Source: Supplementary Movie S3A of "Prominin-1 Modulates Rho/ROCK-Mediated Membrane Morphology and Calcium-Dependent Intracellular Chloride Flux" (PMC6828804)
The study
The authors examine the pentaspan membrane protein Prominin-1 (Prom1/CD133) in cultured cells, asking about its roles in cell shape and in the handling of intracellular chloride ions. For the chloride work they use mouse embryonic fibroblasts (MEFs) from wild-type or Prom1 knockout embryos.

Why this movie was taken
It is the wild-type half of a pair; the companion movie shows Prom1 knockout MEFs. Live cells in what the paper calls low-chloride Krebs medium are loaded with MQAE, a fluorescent chloride indicator shown in greyscale. Chloride quenches MQAE, so a brighter signal means less intracellular chloride and a dimmer signal means more. The calcium ionophore A23187 (5 µM), which provokes calcium uptake into the cells, is added at time 0. Single-panel confocal view, 16 frames; the related figure was imaged at 1 min intervals up to 15 min after the ionophore, which fits the frame count, but no clock is printed. Scale bar 10 µm.

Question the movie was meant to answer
Does MQAE fluorescence in wild-type MEFs change after the calcium ionophore is added, and if so, how and when?

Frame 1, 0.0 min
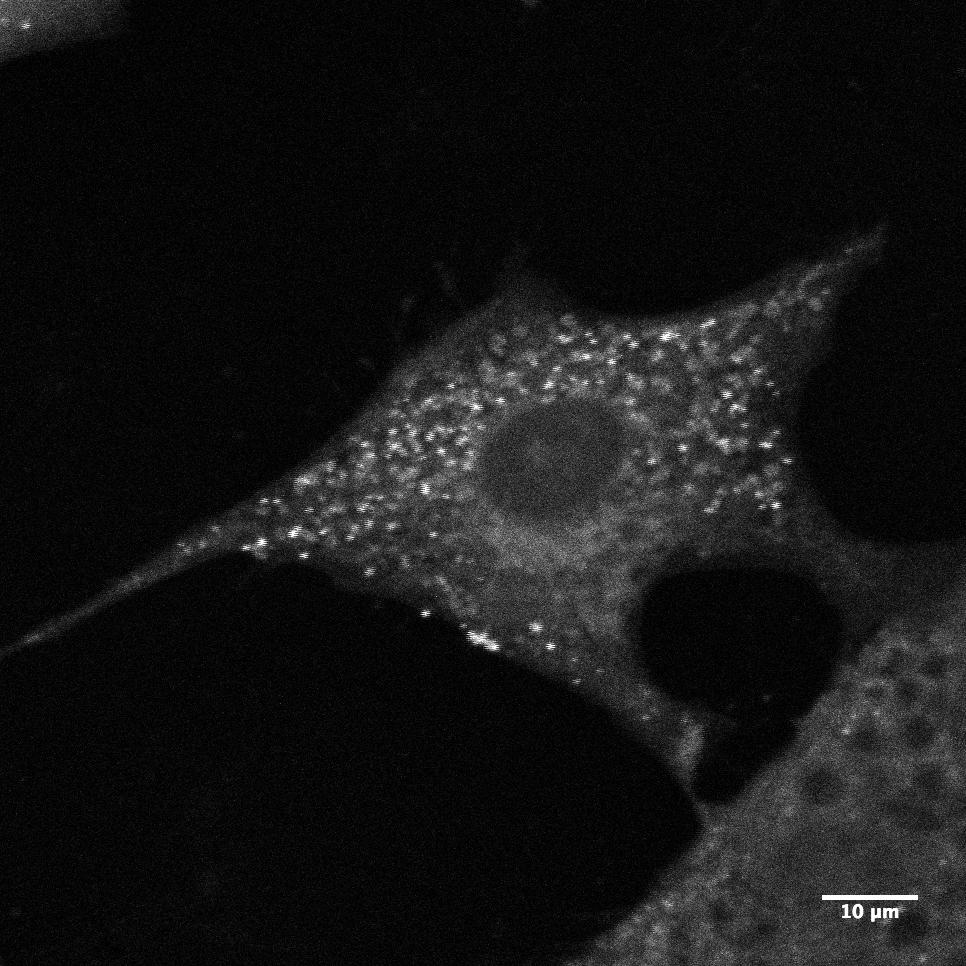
Mouse fibroblasts hold chloride as a balance between cotransporters such as NKCC1, which load it, and channels and KCC-type cotransporters, which let it out. A rise in cytosolic calcium can open calcium-activated chloride channels, known from other cells to include TMEM16A. A23187 carries calcium across membranes without receptor signalling, so it tests that link directly. In low-chloride medium the gradient should favour chloride exit, which would unquench MQAE, and the knockout pair asks whether Prom1 matters for this.

At time 0 the central wild-type cell is well spread and intact, drawn into a long thin process on one side and pulled into concave edges between its attachment points, as expected of a contractile, adherent fibroblast. MQAE fills its cytoplasm at a modest level, and the nucleus is somewhat dimmer. Many bright puncta crowd around the nucleus; they are probably endosomes, lysosomes or mitochondria that have concentrated the dye, so their brightness need not mean low chloride. The large neighbour has smoother cytoplasm with round compartments that exclude dye, perhaps vacuoles or lipid droplets. Because brightness also depends on dye loading and cell thickness, this frame gives each cell its own baseline rather than a chloride concentration.

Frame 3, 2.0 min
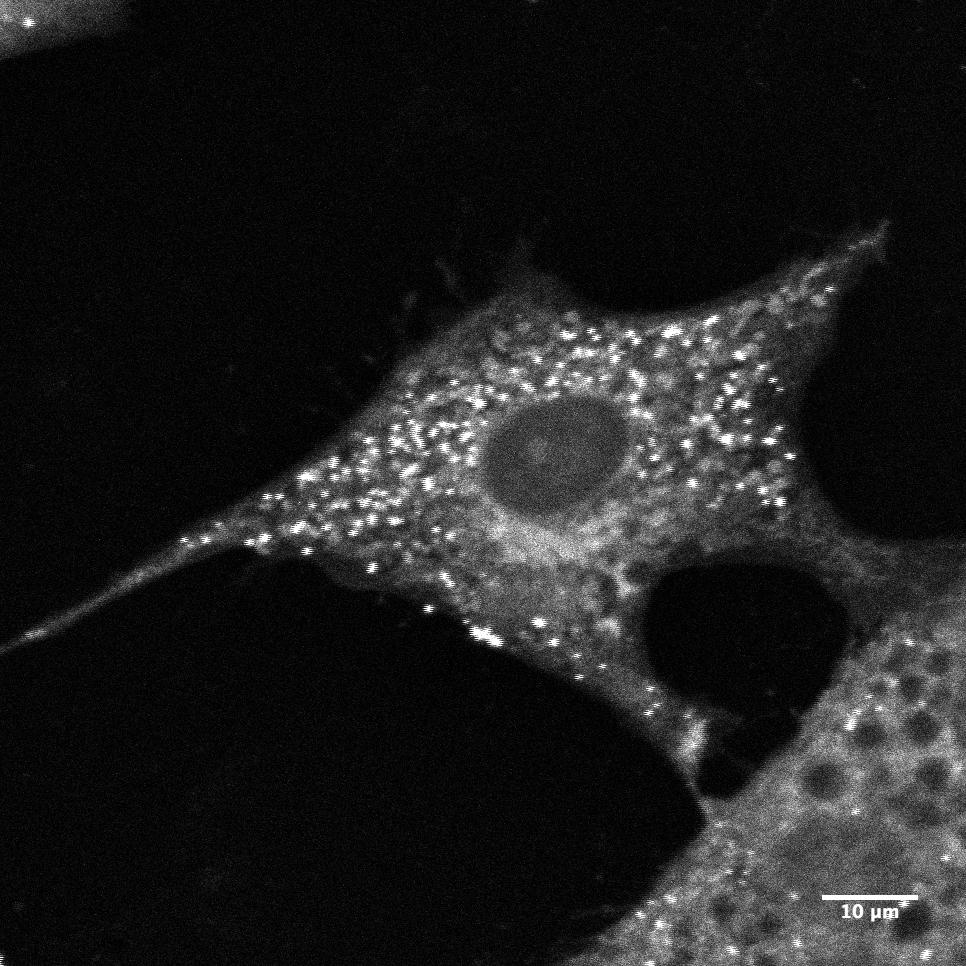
Both wild-type fibroblasts raise their MQAE signal within two minutes of the ionophore, the direction expected if calcium entry opens a route for chloride to leave. At 1 min the signal is strongest around the nucleus, but a higher focal plane probably exaggerates this, because the nuclear borders sharpen while the thin process fades. By 2 min the process and cell edges are back in view, and the cytoplasm, process and puncta are all brighter than at time 0, so refocusing alone is an unlikely explanation.

The nucleus brightens much less. Chloride passes nuclear pores freely, so a purely cytosolic loss should unquench nuclear MQAE too. Some of the gain may therefore come from organelles losing chloride or gathering dye, or from A23187 itself, which is fluorescent and enters membranes. The knockout pair, given the same ionophore, helps separate these. The central cell keeps its spread shape, so contraction and thickening do not explain the rise.

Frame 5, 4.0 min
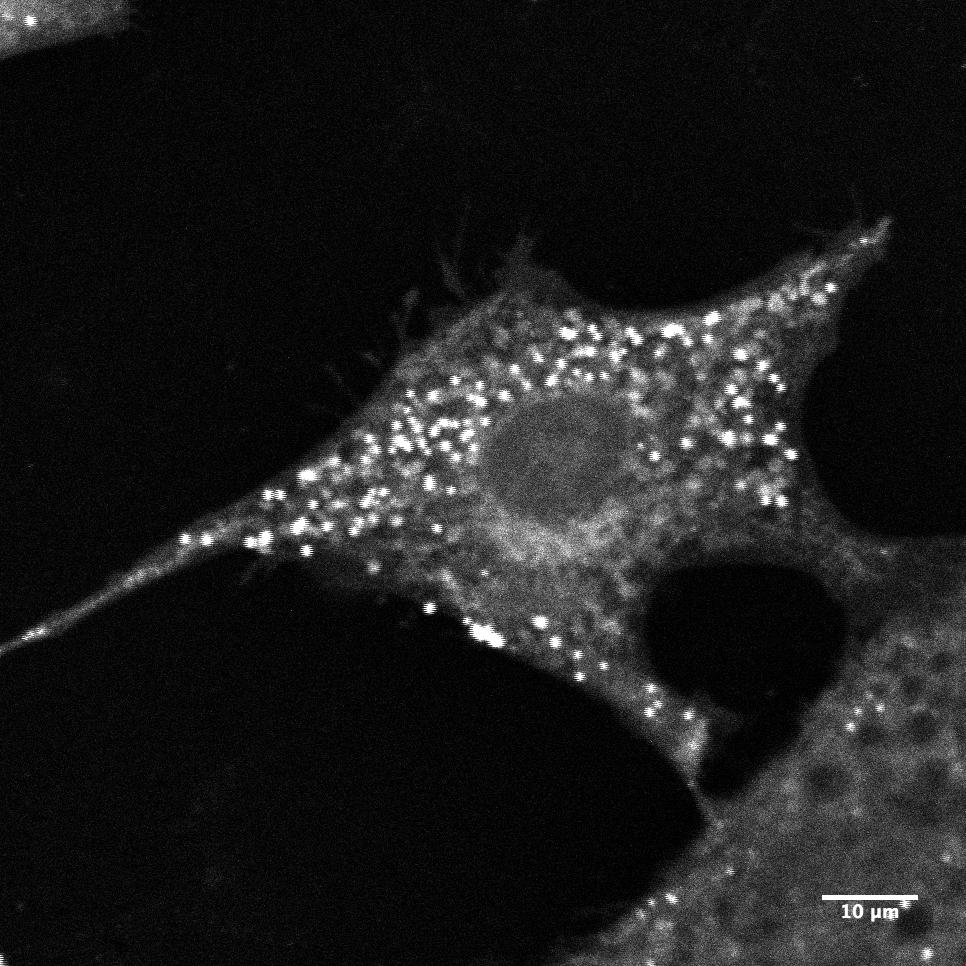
The central fibroblast keeps gaining MQAE signal in its nucleus and thin parts, so chloride loss has probably continued rather than stopped after two minutes. From 2 to 4 min the nucleus brightens by about 13% and the thin lobe ends brighten more, while the reticular cytoplasm around the nucleus dims slightly. The neighbour dims clearly, which could mean chloride re-entry, dye leak or bleaching. But its dye-excluding compartments and the central nucleus blur as fine fibres at the cell edge sharpen, so the focal plane has probably dropped toward the substrate. That would dim thick cytoplasm, favour thin edges and add some blur to the nucleus, so I would call neither a plateau nor a recovery.

The organelles change more distinctly: puncta become larger and rounder, and those along the lower margin enlarge in place, which argues for swelling. A23187 exchanges calcium for protons, so it can disturb ion gradients in acidic organelles and, through calcium overload, make mitochondria swell. Either could be happening here; fusion or more dye uptake is also possible. The brightest puncta therefore remain poor chloride gauges. The cell stays spread and attached.

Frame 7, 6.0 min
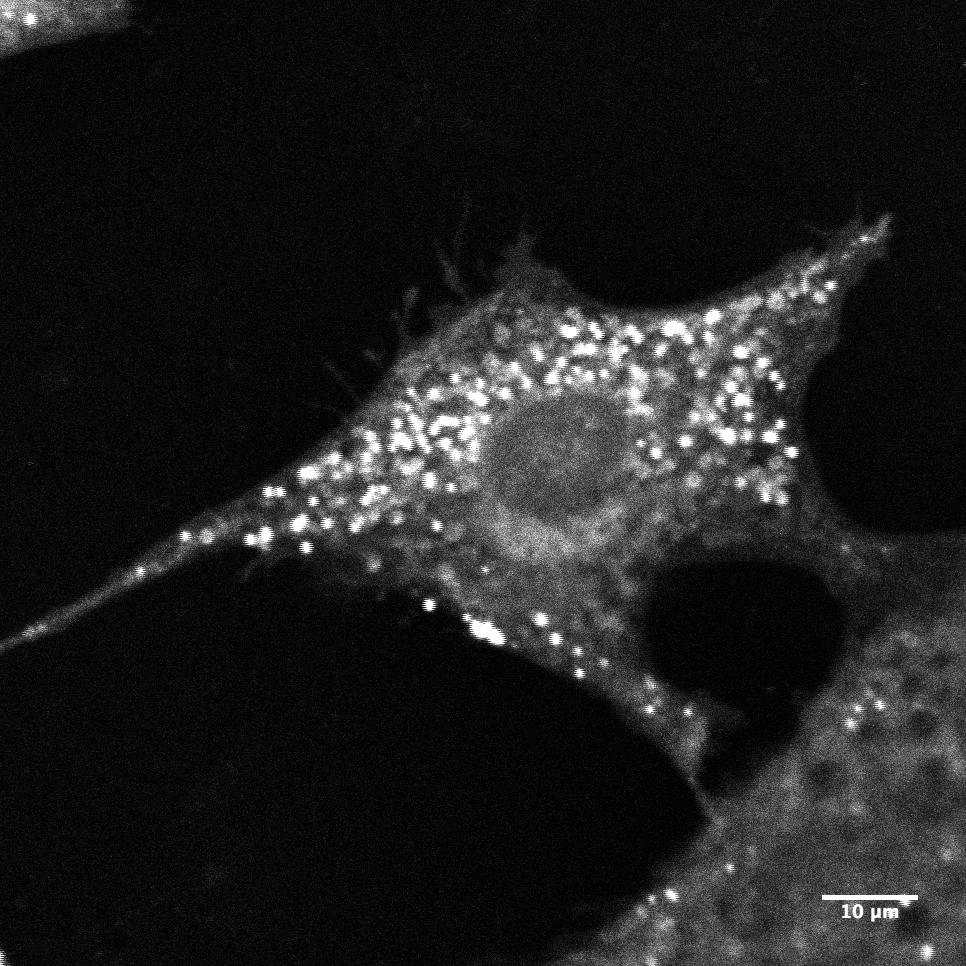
The central fibroblast begins to bleb while its nucleus goes on brightening, so the calcium load is now reaching the cell surface as well as chloride. At 5 min a smooth, dim, organelle-free bulge appears at the margin beside the base of the process. It persists at 6 min, though blurred. Calcium probably loosens cortex from membrane there; in another cell line a related ionophore prolonged bleb expansion and enlarged blebs [PMC7817837].

The nucleus gains nearly 20% between 4 and 6 min at similar focus, as expected if chloride keeps leaving cytosol and nucleus together. The reticular cytoplasm below it brightens at 5 min but falls back by 6 min, and the neighbour does the same as its dye-excluding compartments sharpen and soften. Focus probably drives that flicker, so I would not call it a separate wave of chloride loss.

Puncta beside and above the nucleus become brighter and broader, and some neighbours now blend together. Those along the lower margin hardly move and change less. This uneven change fits dye gathering or swelling in particular organelles better than a uniform fall in cytosolic chloride. Many puncta keep their positions, so organelle transport looks slow; calcium can halt mitochondria through Miro in other cells, but we lack a pre-ionophore comparison here. The cell remains spread, with no obvious dye loss, arguing against gross membrane rupture.

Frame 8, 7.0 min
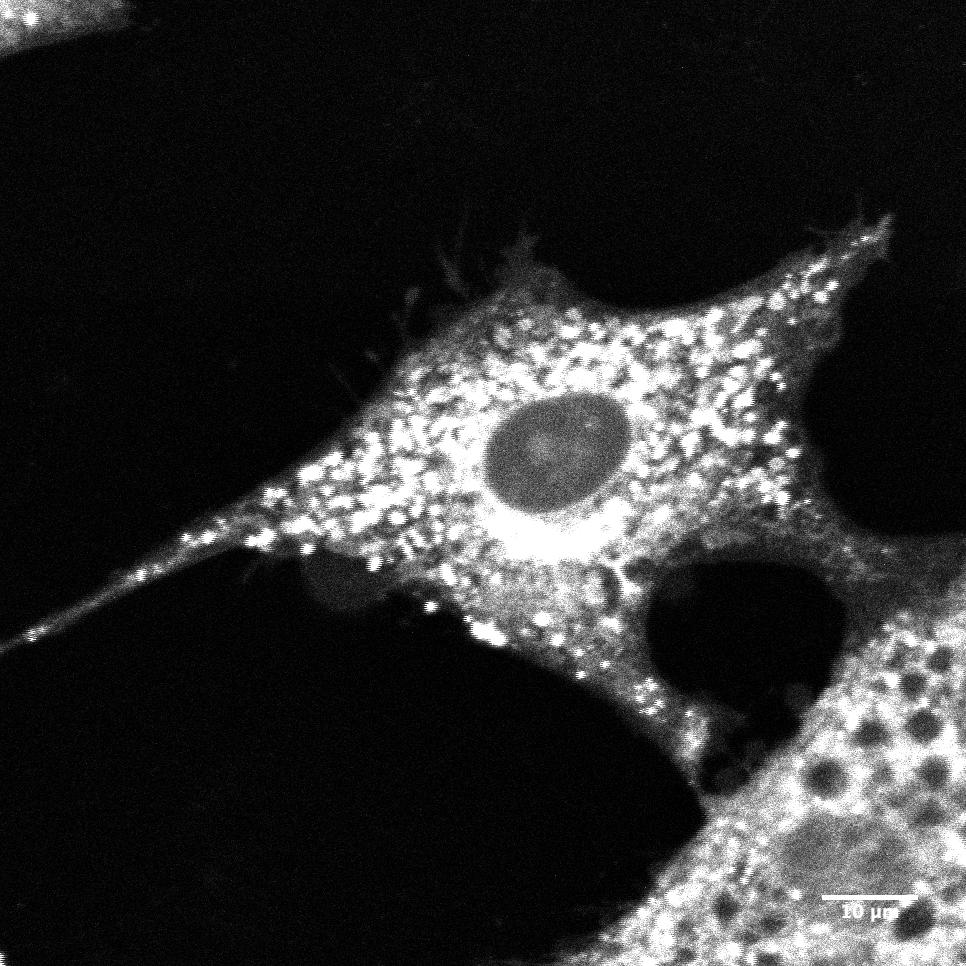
Both fibroblasts look suddenly brighter between 6 and 7 min, but much of the jump comes from a higher focal plane rather than a sudden release of chloride. The nuclear border sharpens and the neighbour's nucleus and dye-excluding compartments return to view, much as at 1 to 2 min. The central nucleus, which should follow cytosolic chloride, rises only about a tenth in this minute, in line with its steady gain so far. Against the frames at similar focus, the central nucleus is about 1.5-fold brighter and the neighbour about 1.6-fold. This fits chloride lost gradually over five or six minutes; how much left in the last one is unclear.

The cytoplasm beside the nucleus nearly saturates, so some of its signal may sit in ER, mitochondria or other membranes, through organelle chloride loss, dye gathering or ionophore fluorescence.

The central cell's bleb is now sharp, about 8 µm wide, smooth, dim and free of organelles. Several smaller round blebs appear in the gap beside the neighbour, and a faint swelling lies in the concave margin facing it. Some of these may have been out of focus before. Calcium overload probably weakens cortex–membrane attachment or raises contractility. The dim bleb, though perhaps thin, also suggests free cytosol is not the brightest compartment.

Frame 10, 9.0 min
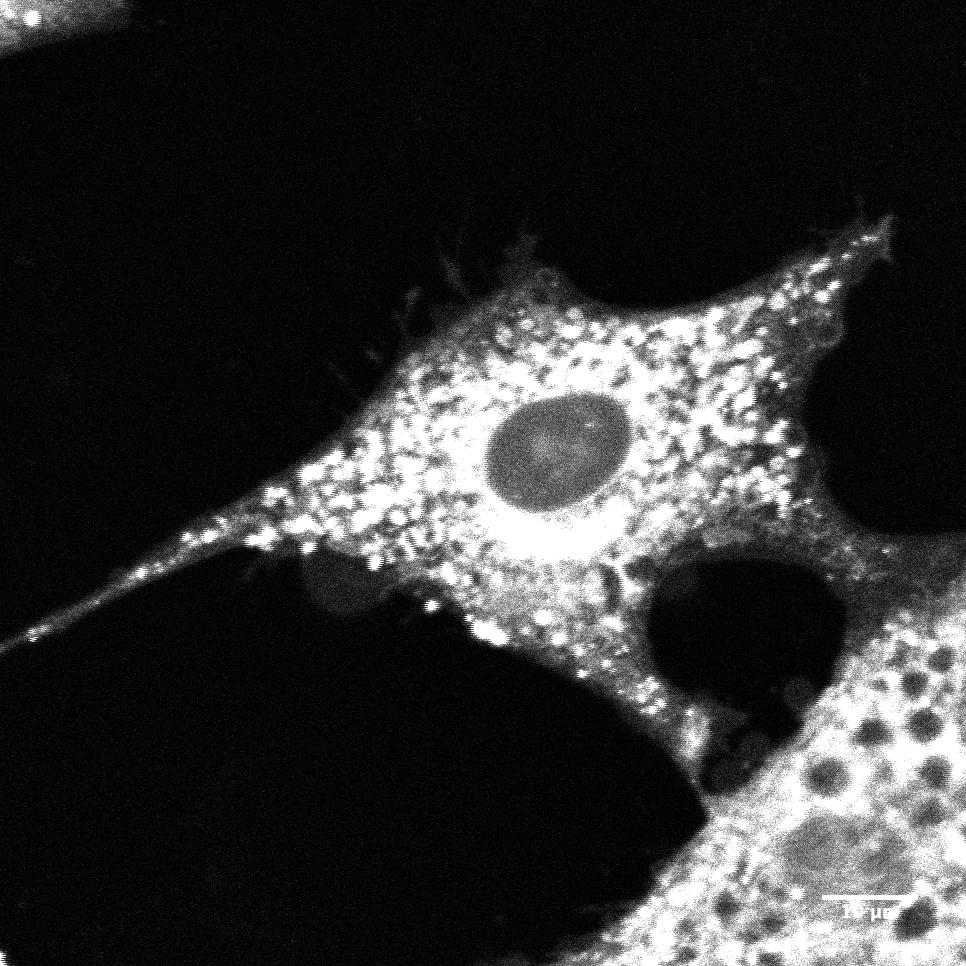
Both wild-type fibroblasts keep raising their MQAE signal through 8 and 9 min, consistent with continued chloride loss under the calcium load. The focal plane now holds steady: the nuclear border, vacuoles and dye-excluding compartments stay equally sharp, so this is better evidence of a real rise than the jump at 7 min. The neighbour gains about 14% over the two minutes in even steps, and its nuclear region brightens too. The central nucleus gains about 9%. Both nuclei rising together is what falling cytosolic chloride predicts, though light from cytoplasm above or below may contribute. The cytoplasm around the central nucleus is near saturation and can no longer report the change; organelle effects or ionophore fluorescence remain possible there.

The central cell's bleb hardly grows and does not retract. Blebs in other cells usually retract over one to two minutes as a cortex forms beneath the membrane and contracts [PMC4632591]; sustained calcium is probably hindering that repair here. The small blebs beside the neighbour are still enlarging, so membrane detachment has not stopped. The cell stays attached and keeps its dye, so its membrane has not grossly ruptured.

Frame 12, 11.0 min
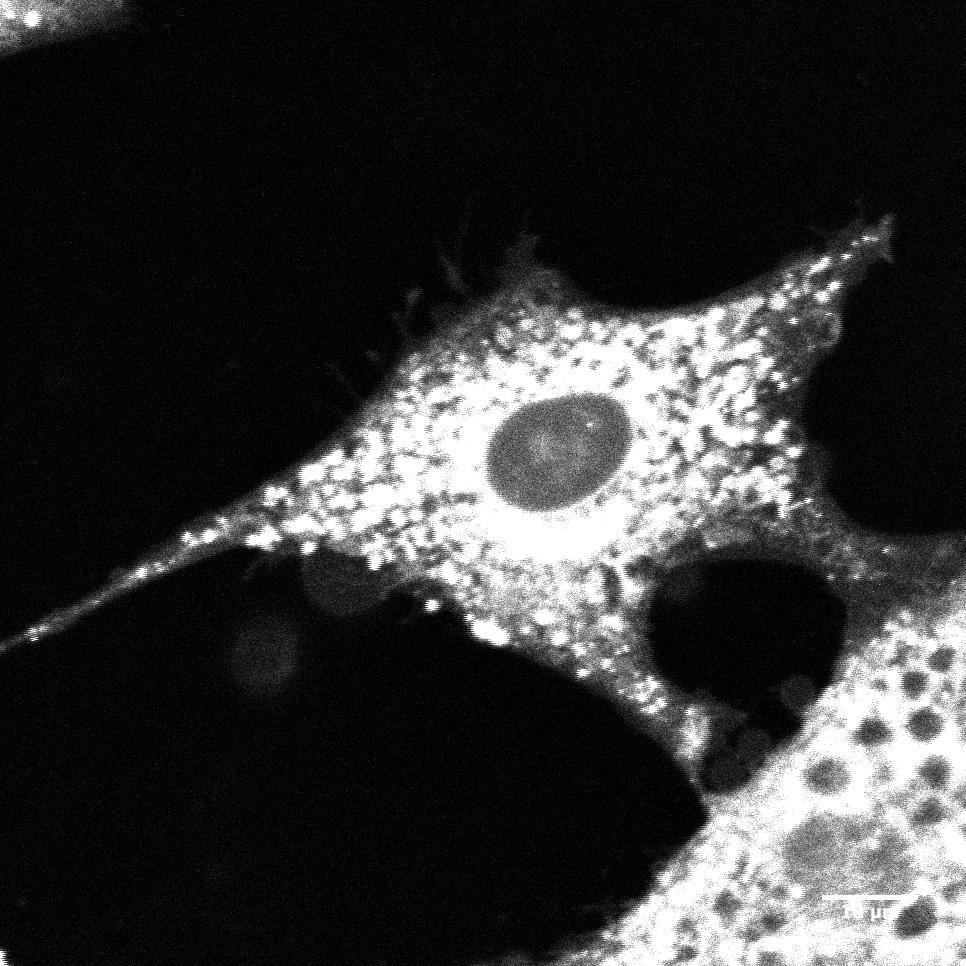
The calcium-loaded fibroblasts go on raising their MQAE signal smoothly through 10 and 11 min, so chloride is probably still leaving, at a slowing visible rate. Focus holds, as the nuclear border and dye-excluding compartments stay sharp. The neighbour gains at both minutes, by less each time, and its nuclear region brightens with it. The central nucleus also gains at both minutes, about 5% in all. Much of the cytoplasm is now saturated, so its brightness can no longer report how much chloride remains, and part of the slowing may be this ceiling. Dye gathering or ionophore fluorescence is not excluded.

Membrane disturbance spreads slowly. The central cell's large bleb persists at nearly the same size, while the small blebs beside the neighbour have reached roughly 3 to 4 µm, so some detachments are still filling. A rounded bulge on the opposite margin gains a brighter rim, and the swelling below it persists. At 11 min a dim, blurred sphere appears beyond the large bleb, apparently separate. It could be a shed vesicle or floating material; one frame cannot say. The large bleb is still there, so it did not simply detach. The process and attachments hold, arguing against gross rupture.

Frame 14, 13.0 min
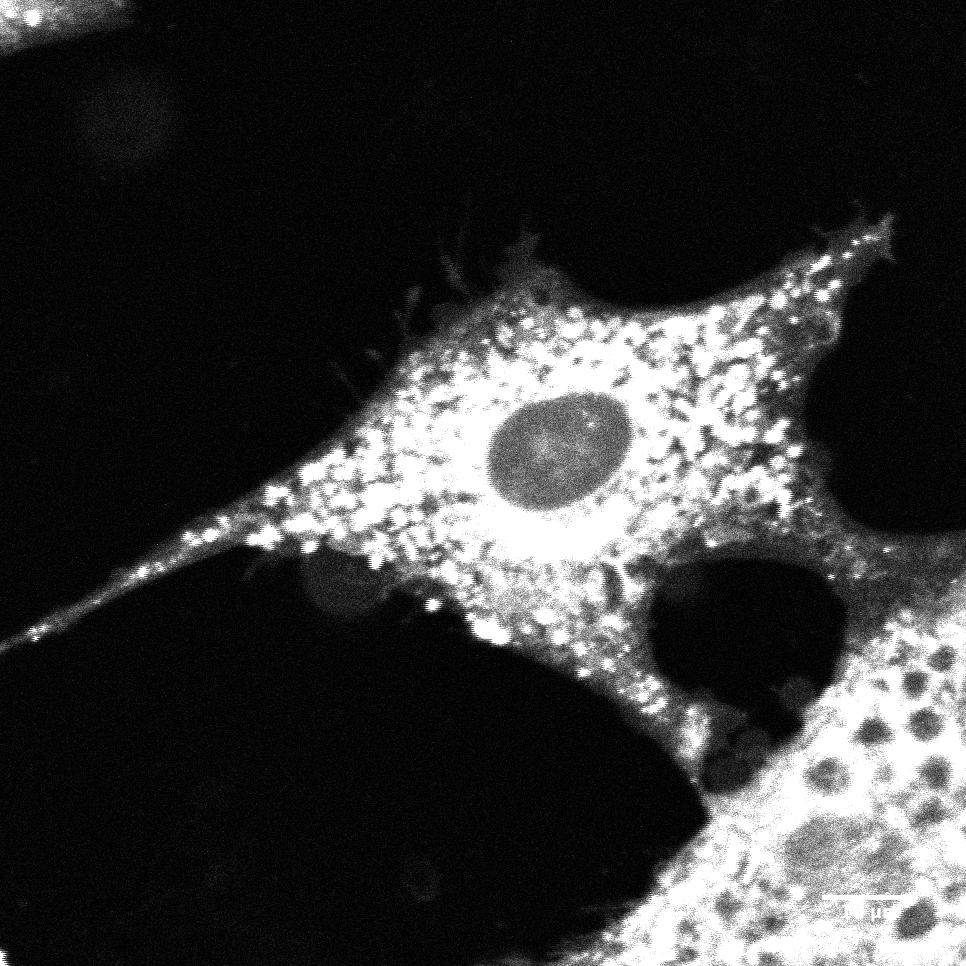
The wild-type fibroblasts are still slowly unquenching MQAE, now most convincingly in the nucleus. The central nucleus brightens at both 12 and 13 min, by about 7% in all, and the neighbour with its nuclear region also gains at each step, by less than before. Continued chloride loss fits this, since chloride should fall in nucleus and cytosol together. Most of the cytoplasm around the central nucleus is saturated, so its apparent stillness says little. Stray light from that cytoplasm, dye gathering and ionophore fluorescence remain possible contributors.

The central cell's large bleb persists without retraction or clear growth and brightens only slightly, and its process and attachments hold. Calcium overload is probably stalling cortical repair without gross rupture. Near the sphere seen at 11 min, a brighter, sharper, ring-like body lies a few micrometres farther from the bleb at 12 min and is gone by 13 min. If it is the same object it is drifting free through the focal plane. Other objects come and go well away from the cell, so it was probably floating material of unknown origin rather than an attached bleb.

